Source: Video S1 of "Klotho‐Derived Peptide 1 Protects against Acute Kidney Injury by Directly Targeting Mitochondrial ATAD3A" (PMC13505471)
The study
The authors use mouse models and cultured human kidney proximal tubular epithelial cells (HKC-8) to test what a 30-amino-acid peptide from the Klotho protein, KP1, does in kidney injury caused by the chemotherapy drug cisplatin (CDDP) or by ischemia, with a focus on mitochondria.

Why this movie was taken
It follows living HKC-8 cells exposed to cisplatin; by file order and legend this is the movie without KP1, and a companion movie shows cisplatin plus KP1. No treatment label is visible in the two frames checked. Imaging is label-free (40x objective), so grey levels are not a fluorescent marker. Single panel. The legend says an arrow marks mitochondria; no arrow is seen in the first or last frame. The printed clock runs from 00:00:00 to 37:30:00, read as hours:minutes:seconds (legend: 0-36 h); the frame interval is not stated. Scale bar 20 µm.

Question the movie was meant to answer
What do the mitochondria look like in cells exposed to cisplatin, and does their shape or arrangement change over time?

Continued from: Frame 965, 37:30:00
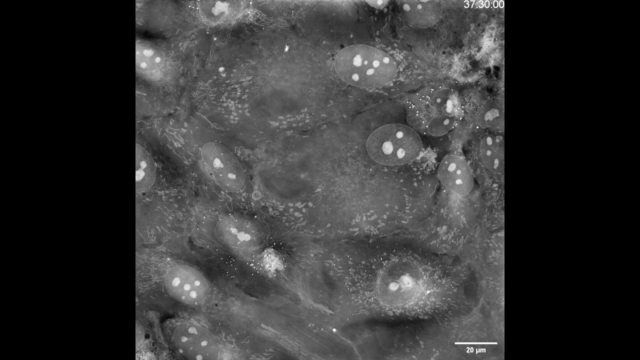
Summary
Proximal tubular cells depend on mitochondria that fuse, divide and move along microtubules, and cisplatin is known to damage both these organelles and DNA. Here the cells kept cycling at first. About eight probably divided, two within the first 01:20 and the last at about 16:20, with normal rounding, furrowing and respreading. None was seen to divide in the final 21 hours, as expected if cisplatin arrests cells before mitosis, although crowding could contribute.

Winding mitochondrial threads were visible early in several flat cells. Short rods and dots became common from about 10:00 to 12:30 and predominated in many cells later, but the forked-nucleolus and upper-left cells kept threads for many hours. Clusters beside nuclei formed and dispersed, so transport continued. Most cells survived. The vacuolated upper-right cell contracted repeatedly from about 14:10, collapsed abruptly at 25:20 and swelled into a coarse mass without a recognisable nucleus, probably dead. A neighbour collapsed in the same way at 35:40.

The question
The movie answers this partly. Mitochondria do change, from threads in several cells (00:00, upper cell; 07:40, mixed) toward separate short rods, ovals and dots in many cells (16:10, 26:00, 37:30). Across flat cytoplasm, the share of thread- and rod-like structures more than 3.5 times longer than wide fell from about 36% in the first three hours to 28% by 12-15 hours and 25% by 18-21 hours, then stayed near 28%, while median width rose by about a tenth. Arrangement also shifts between spread and perinuclear. The change is uneven: at 26:00 the upper-left cell carries long threads while the lower-right cell has short pieces. Increased fission or reduced fusion fits best, with possible swelling, but no single organelle was followed through a split, and focus, cell thickness and other granules affect the measure. One right-hand cell already had rods at the start. In the companion movie with KP1 the same share began at 37% and ended at 38-39%, which is in line with protection, but one field each cannot establish it. Without an untreated control, the change cannot be assigned to cisplatin.

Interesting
First, divisions stop after about 16:20, while nuclei enlarge: the three-nucleolus nucleus grows from roughly 280 µm² at 04:00 to about 390 µm² at 27:10. This could mean G2 arrest or early senescence, though normal growth after its division and flattening also widen nuclei. I am moderately sure of the pause and less sure of the cause. A FUCCI reporter, DNA content and γH2AX, with untreated cells, would test it.

Second, the lower-right nucleus rotates. It turns nearly half a turn anticlockwise between 22:00 and 24:00, then about four turns clockwise by 37:30, in bursts with pauses and brief reversals, amid short, crowded mitochondria. Dynein may drive it, implying usable ATP. I am sure of the rotation; ten-minute sampling and a few repeated views limit the exact count. Dynein inhibition, nocodazole and an ATP sensor would test this.

Third, the upper-right cell repeatedly contracts and respreads before its probable death. This could be failing adhesion or intermittent actomyosin contraction before commitment to apoptosis. I am sure of the early cycles and fairly sure of death, and a neighbour's similar collapse suggests a shared route, but two cells are few. Caspase-3/7 and membrane-permeability dyes, with ROCK inhibition across many cells, would separate the routes.

